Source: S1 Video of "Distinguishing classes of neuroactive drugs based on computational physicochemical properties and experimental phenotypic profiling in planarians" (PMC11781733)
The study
The authors expose intact adult freshwater planarians (Dugesia japonica, asexual flatworms a few mm long) to antidepressants, antipsychotics or anxiolytics, film them within 15 min to 3 h of adding the chemical, and score body shape and behaviour to test whether drug classes can be told apart.

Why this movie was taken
It illustrates behaviour categories that a researcher scored by eye, blind to treatment. Each worm is alone in a well of a 48-well plate, in 200 µl of solution. The images are greyscale, with no fluorescent marker; the worm is dark on a lighter background. One well fills the frame. The first and last frames show different wells, so the file seems to join several example clips one after another; where they change is not stated. The chemical and concentration for each clip, the frame interval and the scale are not given, and no clock or scale bar is visible in the two frames seen.

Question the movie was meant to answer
How does each worm move and change its body shape, and how do the examples differ from one another?

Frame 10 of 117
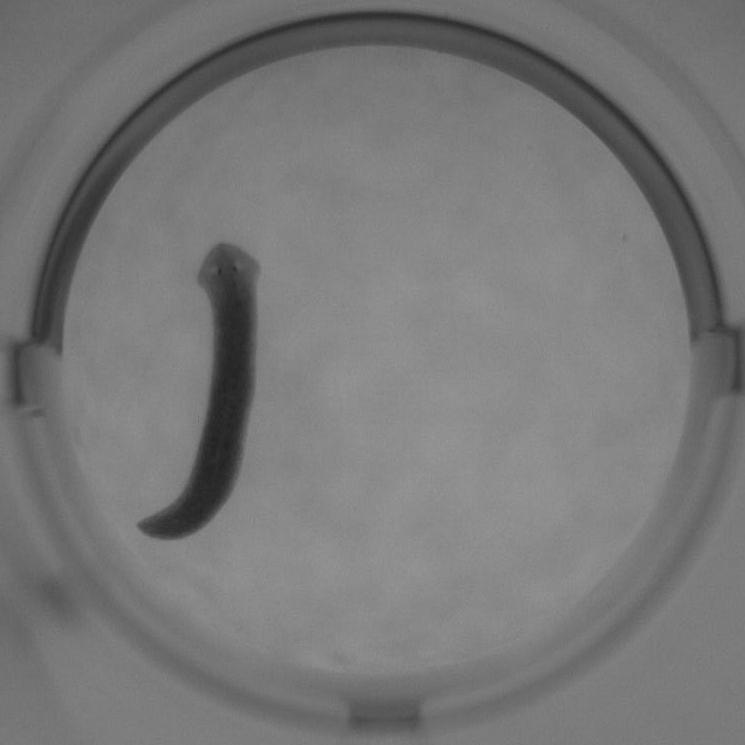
The planarian is a soft flatworm with no skeleton, so its shape at any moment reflects which body-wall muscles its nervous system is contracting. Circular, longitudinal and diagonal fibres, with dorsoventral fibres crossing the body, squeeze against its deformable tissues to lengthen, shorten, bend or flatten it. In normal planarians, beating cilia on the ventral epidermis drive smooth gliding over secreted mucus, while muscle steers; strong irritation or loss of ciliary drive can bring out muscle-powered gaits such as peristalsis or scrunching. A bilobed brain and paired ventral nerve cords control this using serotonin, dopamine, acetylcholine and GABA, among other transmitters. Psychiatric drugs act on several of these pathways, so the experiment asks whether drug classes leave distinguishable marks on posture and movement.

The title card before this clip names it as normal gliding in 0.5% DMSO, the solvent alone, so this worm is the undrugged reference. It is extended and evenly wide, with smooth margins and no local constrictions or tight coil, so its muscle tone looks balanced. The paler, thinner head is spread flat, with its side lobes (auricles, which are chemo- and mechanosensory) held out and two pigmented eyecups visible. The tapered tail curves to one side, perhaps trailing through a turn. This posture fits normal gliding, but a single frame cannot show whether the worm is moving.

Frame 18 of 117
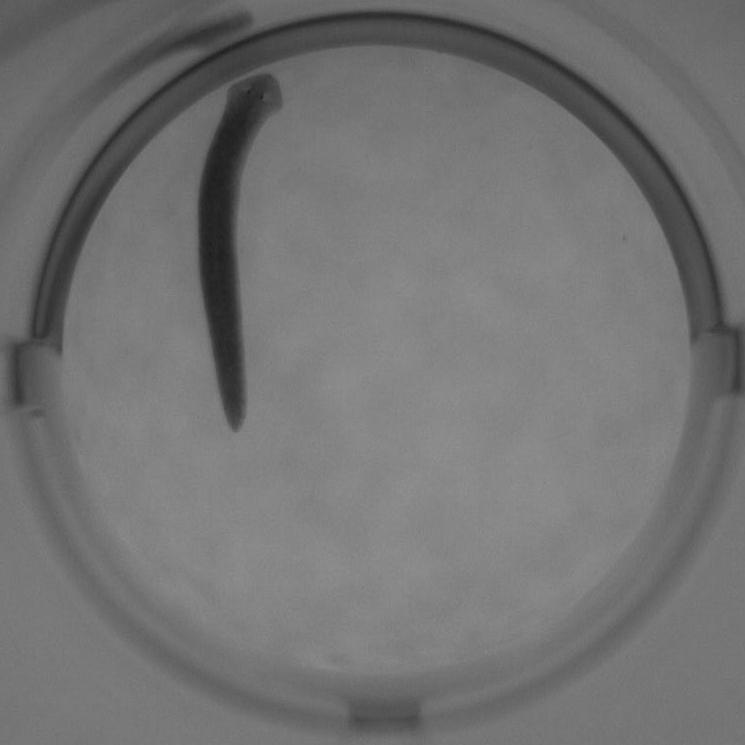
The planarian in DMSO is gliding. It travels head first by about half a body length, and its tail follows at a similar, fairly steady pace, drawing out of its bend as the worm straightens. This confirms that the earlier curve was a trailing turn rather than a held contraction. The margins stay smooth, with no travelling constriction and no repeated shortening and lengthening, which argues against peristalsis or scrunching. Ventral cilia beating against mucus probably supply the thrust, though they cannot be resolved here. The body becomes about a tenth longer and slimmer, probably because mild circular-muscle tone extends it as it straightens.

Near the well wall, the head swings aside and the front of the body begins to curve along the edge. Longitudinal muscle on the inside of the bend probably shortens more than its opposite side, perhaps prompted by touch or flow signals from the head margin and auricles. Ciliary propulsion, steering muscle and sensory control therefore appear coordinated in this solvent control.

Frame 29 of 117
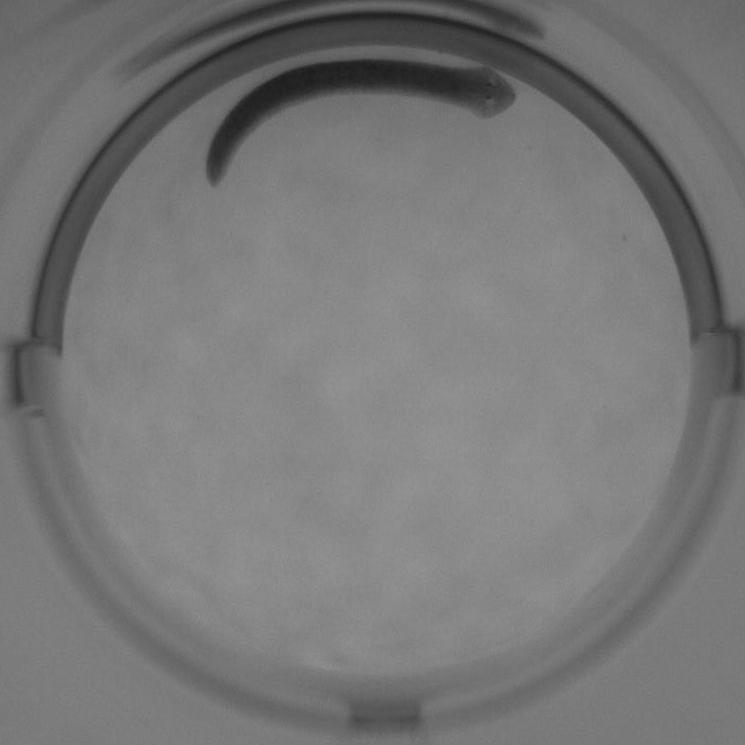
The planarian keeps gliding and turns the corner into wall-following, covering roughly two-thirds of a body length. Head and tail advance at similar, fairly steady rates while body length barely changes, so thrust is still probably ciliary, with no sign of a shorten-and-extend cycle.

The bend stays near the same place in the well while successive body regions pass through it, so it moves from just behind the head toward the tail. The trunk and tail thus roughly follow the path the head chose. Probably longitudinal muscle on the inner side shortens region by region, coordinated along the ventral nerve cords, though a flexible body drawn along by its own cilia could also follow passively.

The head narrows in view along the wall, probably tilting against it, then flattens again and angles slightly inward, showing both eyecups. Planarians commonly follow edges, so this looks like intact sensory-guided steering rather than a fixed C-shaped contraction.

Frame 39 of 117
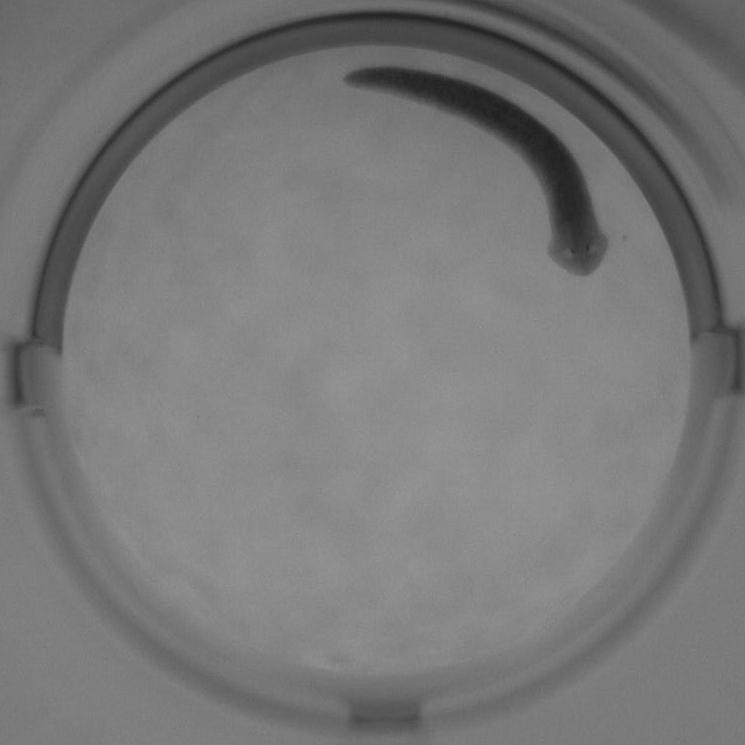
The planarian keeps gliding but now steers away from the wall. Its head briefly follows the edge, then swings inward more sharply than the wall curves, opening a gap between them. No barrier is visible on the outer side of this turn to deflect it, so it looks actively steered. Longitudinal muscle on the inner side of the neck probably shortens under brain and nerve-cord control; what prompts the turn cannot be seen.

The worm slows as it turns its head, to roughly half its earlier pace, and becomes slightly shorter and wider, then speeds up again along the new heading. Head and tail slow together and no second shortening follows, so this looks like a brief reduction of thrust during steering rather than a muscular step. The earlier bend runs out through the tail as a new one forms behind the head. That bend stays near the same place in the well while the body passes through it into the front of the trunk, again showing the rear following the head's path. Head and tail each advance about half a body length overall, so ciliary thrust remains the likeliest drive. The head stays broad, with its auricles held out. Gliding and steering therefore still look intact.

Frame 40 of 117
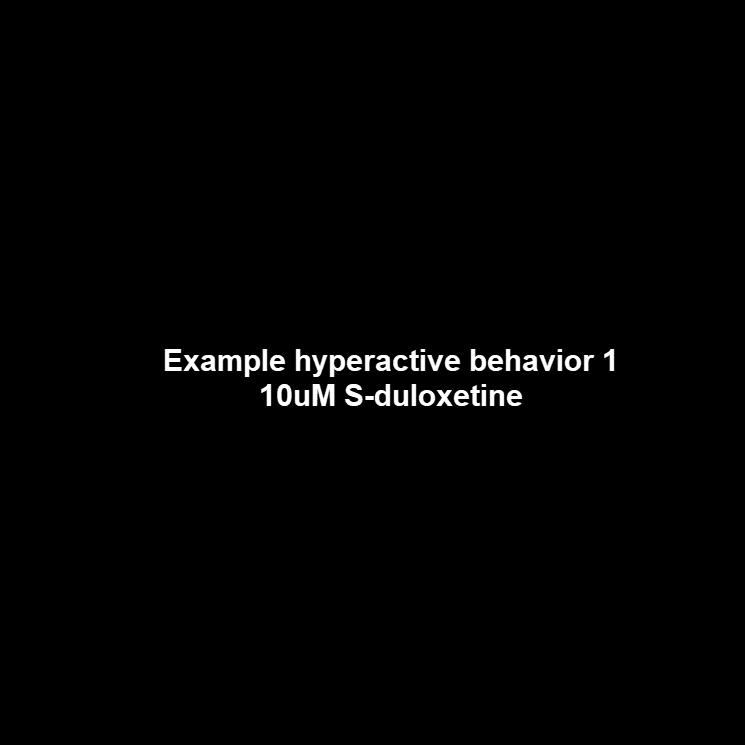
No planarian is visible here. The solvent control's sequence ends and a title card introduces another example, scored as hyperactive in 10 µM S-duloxetine, so the next posture should not be read as a continuation of that inward turn. The control has set the reference: steady travel, near-constant length, a flat head and smooth steering.

In mammals, duloxetine blocks the serotonin and noradrenaline reuptake transporters, prolonging the action of these transmitters. In planarians, serotonin signalling supports ciliary gliding: in another species, a serotonin antagonist replaces smooth gliding with inchworm-like muscular crawling (PMC4154299). If duloxetine acts on a similar transporter here, excess serotonin could disturb both propulsion and body-wall contraction, though other targets or general irritation are possible. The label gives the observers' score, not a mechanism. The coming frames should show whether this worm glides faster, or instead makes repeated muscle-driven bends and shape changes.

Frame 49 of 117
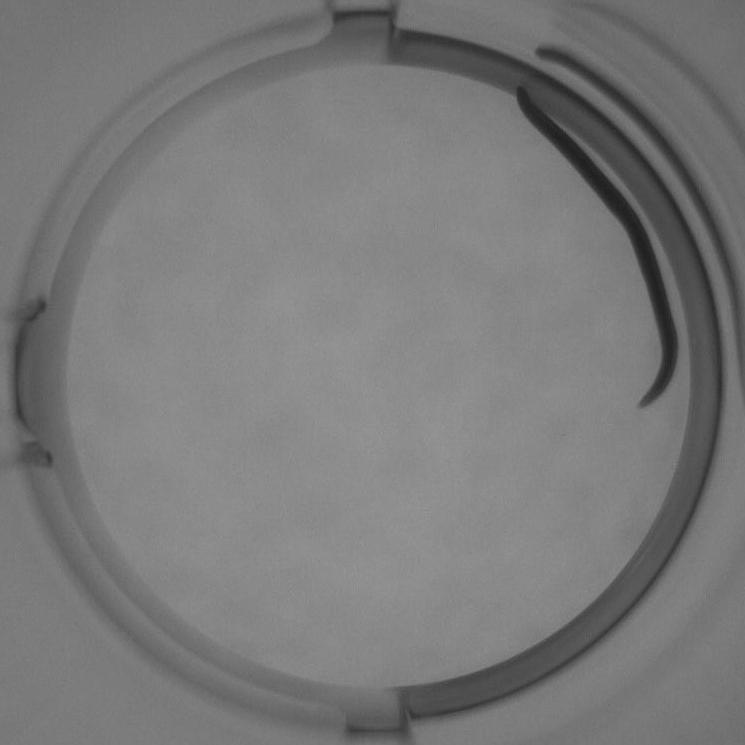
The planarian in 10 µM S-duloxetine is strongly extended rather than contracted: its body is long, slim and smooth-edged, without the constrictions of peristalsis or the shortening of a scrunch. Circular muscle squeezing the body while longitudinal muscle relaxes could produce this shape. However, a flatworm tilted onto its edge would also look narrow and uniformly dark, and this worm lies beside the wall with no spread auricles or eyecups visible, so rolling is a real alternative.

The blunt end touching the wall is probably the head, and the tapered end the tail. The trunk bends only roughly along the wall, while the tail hooks inward more sharply, suggesting stronger longitudinal contraction on its inner side. That could be a swing of the tail or a bend left over from a turn.

This is the first view of this worm, so the hyperactivity score cannot yet be tested. The muscles can still extend and bend the body, but speed and ciliary drive remain unknown.

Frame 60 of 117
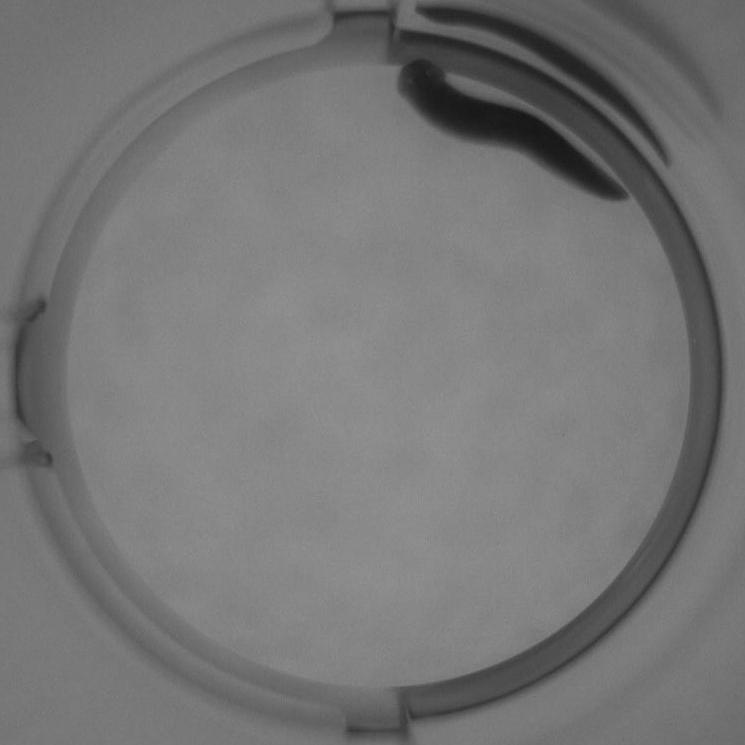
The duloxetine-exposed planarian shortens and twists about its long axis as it moves, so muscle is now contributing visibly. At first its head barely advances while its tail is drawn toward it; the tail swings straight, hooks once more, then straightens. The head then moves along the wall and turns into it, with the tail keeping pace. Overall the tail travels nearly twice as far as the head, and the body ends roughly a quarter shorter, unlike the control's near-constant length.

The width roughly doubles, far more than such shortening alone should produce, so the worm is mainly turning from its edge onto its flat side. It does not turn all at once. The head end and tail end broaden while the middle is still narrow, and later a tight waist lies just in front of a paddle-like tail, as a twisted ribbon would look. Diagonal muscle probably produces the twist and longitudinal muscle the shortening, although a contraction passing along the body could add to the moving thick region. Similar long-axis twisting has been named screw-like hyperkinesia in planarian drug studies (PMC9362985).

Without a clear re-extension this is not a scrunching step. Ciliary thrust may persist.

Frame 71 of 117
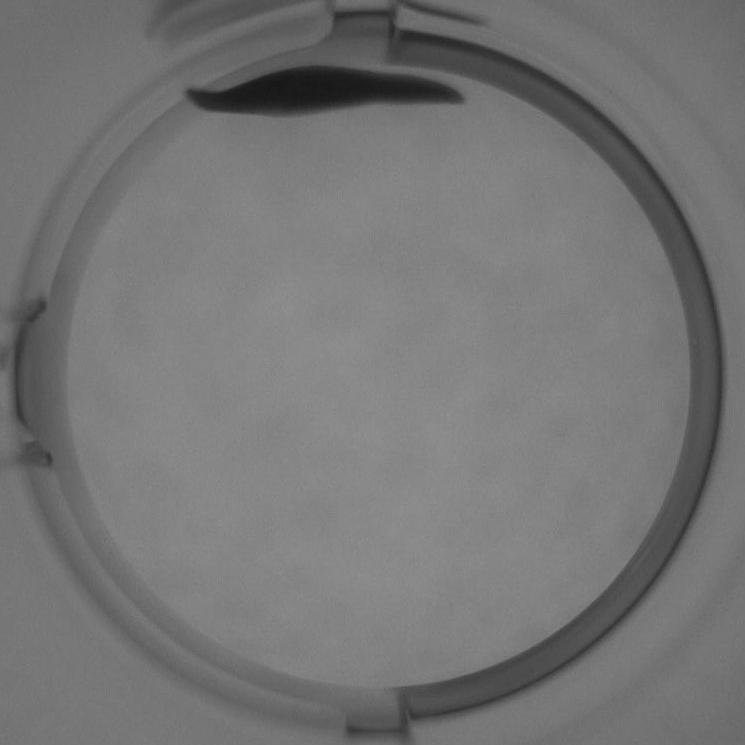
The duloxetine-exposed planarian goes on shortening and then re-extends, its first clear cycle, which strengthens the case for a muscle-driven contribution. Its tail first draws forward while the head barely advances, shortening the body by about a further fifth, so it is now little more than half as long as when this clip began. The head then reaches onto the wall and the body lengthens. As the head swings back off the wall, a notch appears behind it and the body shortens slightly, before the head lunges ahead faster than the tail and the worm lengthens again.

Longitudinal muscle probably gathers the body, and circular muscle extends it. The changes are irregular and interrupted by head swings, so they are not clearly scrunching. The head switches between a rounded, flat face, a thin dark edge and a pointed tip, and the notch lies where head and trunk seem to face different ways, so the front is probably twisting back and forth about the long axis through diagonal muscle.

Head and tail still advance by roughly three-quarters of this shortened body, no farther than the control did over as many frames. Hyperactivity therefore shows as restless bending, twisting and reshaping rather than as faster travel. Cilia may still contribute; excess serotonin remains one possible cause.

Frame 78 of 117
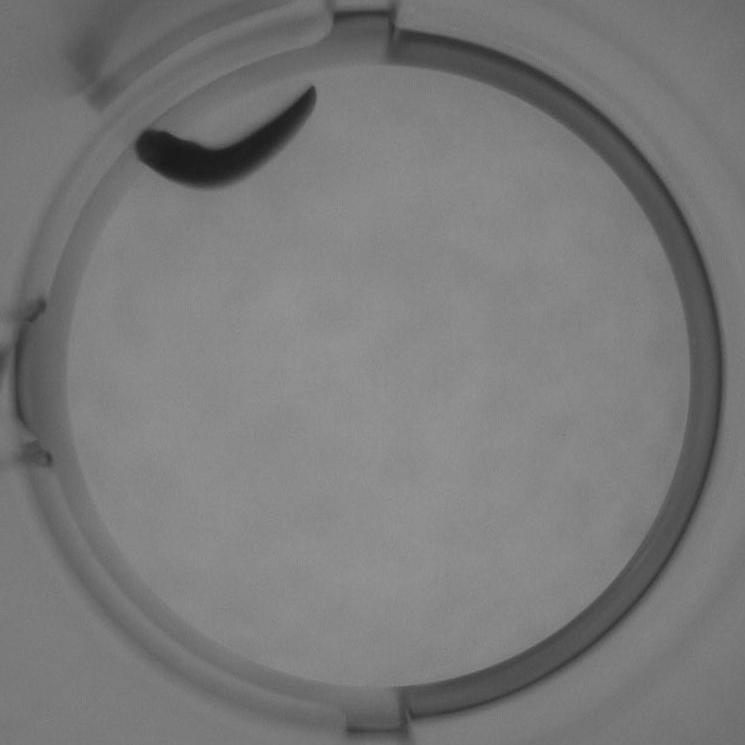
The duloxetine-exposed planarian reaches, then gathers its body behind its head in a second cycle. It first lengthens by about a tenth and slims as the head pushes forward to the wall. The head then stalls and hooks back while the tail keeps advancing, leaving the body roughly a third shorter and thicker, especially at the front. Circular muscle probably drives the reach, and longitudinal muscle the gathering. Because the head is against the wall, the rear could also be gliding on its cilia into a blocked front end.

Opposite bends behind the head and near the tail briefly make an S, so longitudinal muscle is probably contracting on opposite sides at different levels. The tail then unbends, leaving a C. The front bend stays nearly fixed in the well as the trunk slides through it. The head passes from a thin dark edge to a broad face with a folded-looking margin while the trunk keeps its own orientation, which again points to twisting about the long axis. This reshaping fits restless hyperactivity, but with the head stalled it is still not clear scrunching.

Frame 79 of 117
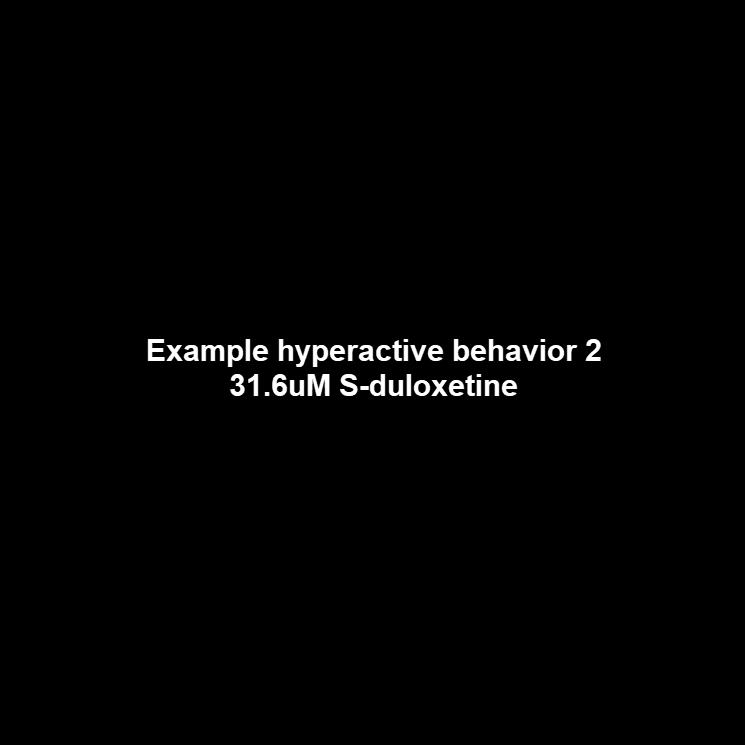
No planarian is visible here: the 10 µM worm's sequence ends with its body still short and bent into a C, and a title card introduces a second hyperactive example, in 31.6 µM S-duloxetine. The outcome of that last gathering at the wall is therefore not shown, and the next posture should not be read as its continuation.

The drug is the same but about three times more concentrated. If duloxetine acts on planarian monoamine transporters, the higher dose could block more reuptake and disturb muscle and ciliary control more strongly. It could also recruit other targets or irritate the worm. In mammals, for instance, duloxetine can block sodium channels at micromolar levels.

Stronger or more regular shorten-and-extend cycles would suggest a greater shift to muscle-driven movement, whereas weak or stalled movement could point to toxicity. With one worm per dose, any difference could also be individual variation.

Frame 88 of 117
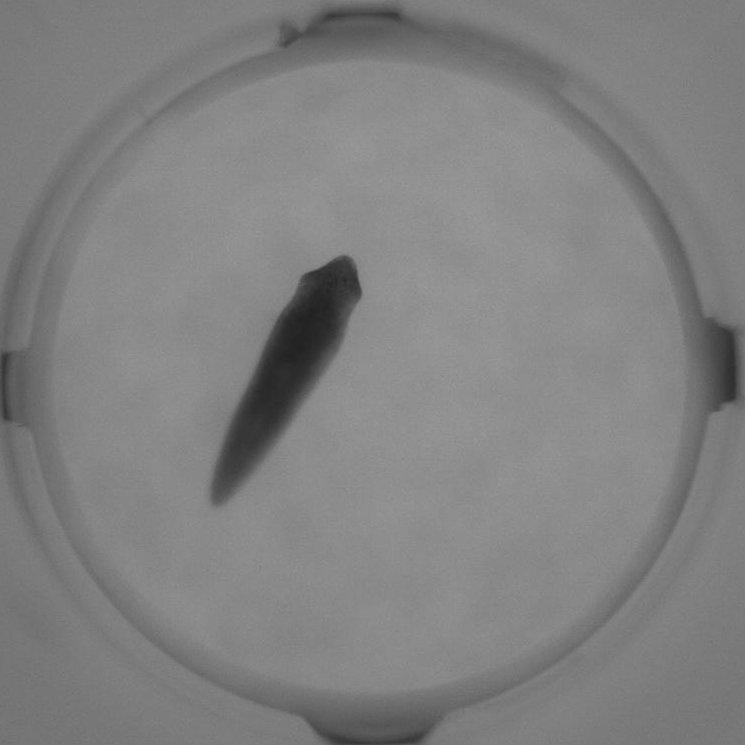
The planarian in 31.6 µM S-duloxetine holds its body straight and tapered in open water away from the wall, with the head broad and both auricles projecting. Longitudinal tone therefore looks balanced between left and right, unlike the hooked and S-shaped bends of the 10 µM worm. The visible auricles show that this worm is lying roughly flat, so here at least its outline can be read as body shape more safely.

The trunk is widest a little behind a shallow neck and narrows smoothly to the tail, with no sharp constriction. This could be an ordinary gliding shape, or a moderately shortened phase of a muscle-driven cycle. The head is darker than the first worm's and its eyecups are not clear, possibly because it is less flattened, though pigmentation or lighting could differ.

The posture shows no gross paralysis-like coil or contortion, but this is the first view of this worm. Hyperactivity, ciliary drive and any dose effect remain untested until it moves.

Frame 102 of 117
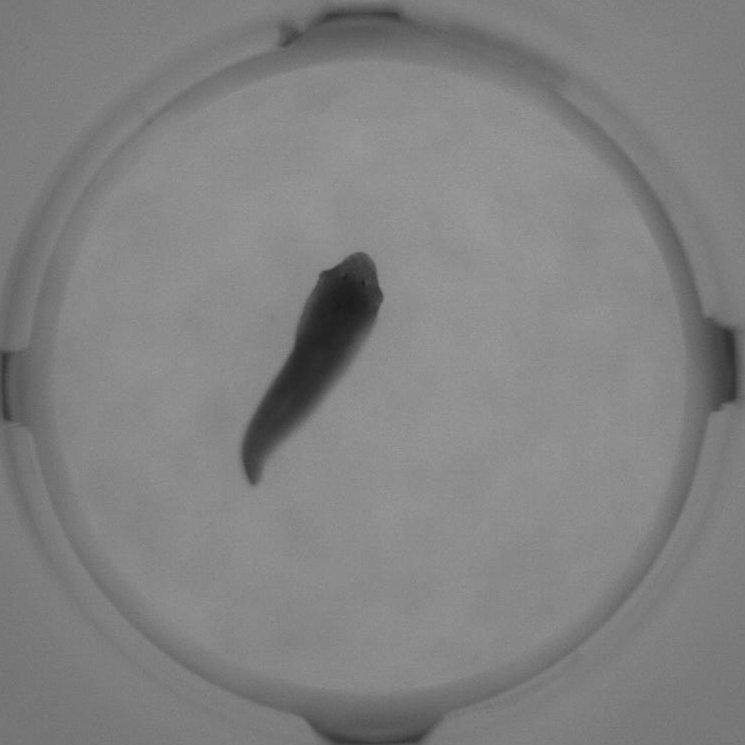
The planarian in 31.6 µM S-duloxetine moves mostly in place, suggesting weak or poorly converted ciliary thrust. Its head gains only about a twentieth of a body length and its tail about a seventh, far less than the earlier worms if frame timing matches. What moves most is the head, which nods. It flattens and pales so that both eyecups show, then darkens and blunts with the auricles raised, and repeats this, with eyecups clear around frames 91, 97 and 102. The control's head stayed flat throughout its glide. Muscles in the head and neck are probably lifting or contracting it and releasing it again, so it is not holding on to the substrate steadily.

The strongest of these changes is abrupt: the head pulls back or tilts into a blunt front edge with flared auricles, and the trunk bends and slims. Because the body narrows while also shortening slightly, muscle is probably thickening it dorsoventrally, or the front is lifting or rolling. The head then re-extends and flattens while the tail hooks, so longitudinal muscle is probably contracting unevenly at successive levels.

Hyperactivity here looks like head nodding and bursts of reshaping rather than travel, without a scrunching rhythm. Disturbed monoamine control or irritation could cause this, but one worm cannot establish a dose effect.

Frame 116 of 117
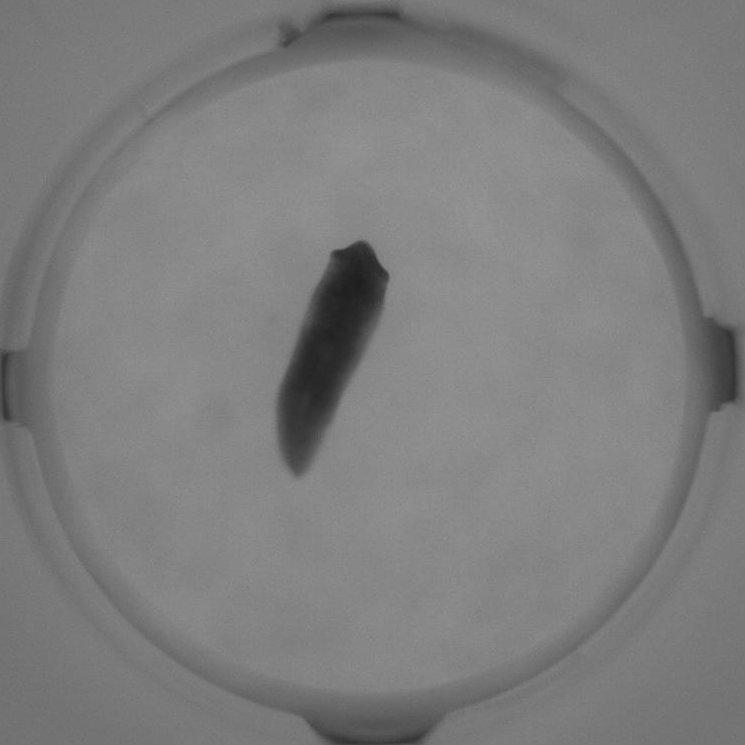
The planarian in 31.6 µM S-duloxetine extends and contracts without getting anywhere, while its head goes on nodding. Its tail first unhooks but its tip shifts by only about a tenth of a body length, while the head reaches forward and the body lengthens by nearly a fifth. The body also broadens and pales, so dorsoventral muscle is probably flattening it. The head then blunts with its auricles flared, and the tail tip goes blunt with a dark edge, probably curled under or lifted. In one abrupt step the body shortens, to about a quarter below its peak; the neck darkens and folds on one side while the head itself spreads flat with both eyecups showing. The tail swings across and its tip reappears, the head blunts again, and the worm partly straightens and re-extends slightly.

Longitudinal muscle probably drives this shortening, but both ends move inward, the tail rather more than the head. In scrunching, known from other work, the head anchors while the body contracts, then the tail anchors while it extends (PMC9362985). Poor anchoring by a nodding head could explain its net gain of only about a twentieth of a body length. The head has now flattened and blunted several times at uneven intervals, which strengthens the case for muscular reshaping with little effective ciliary gliding. Altered monoamine signalling remains one possible cause, and this single worm cannot separate it from irritation or dose.

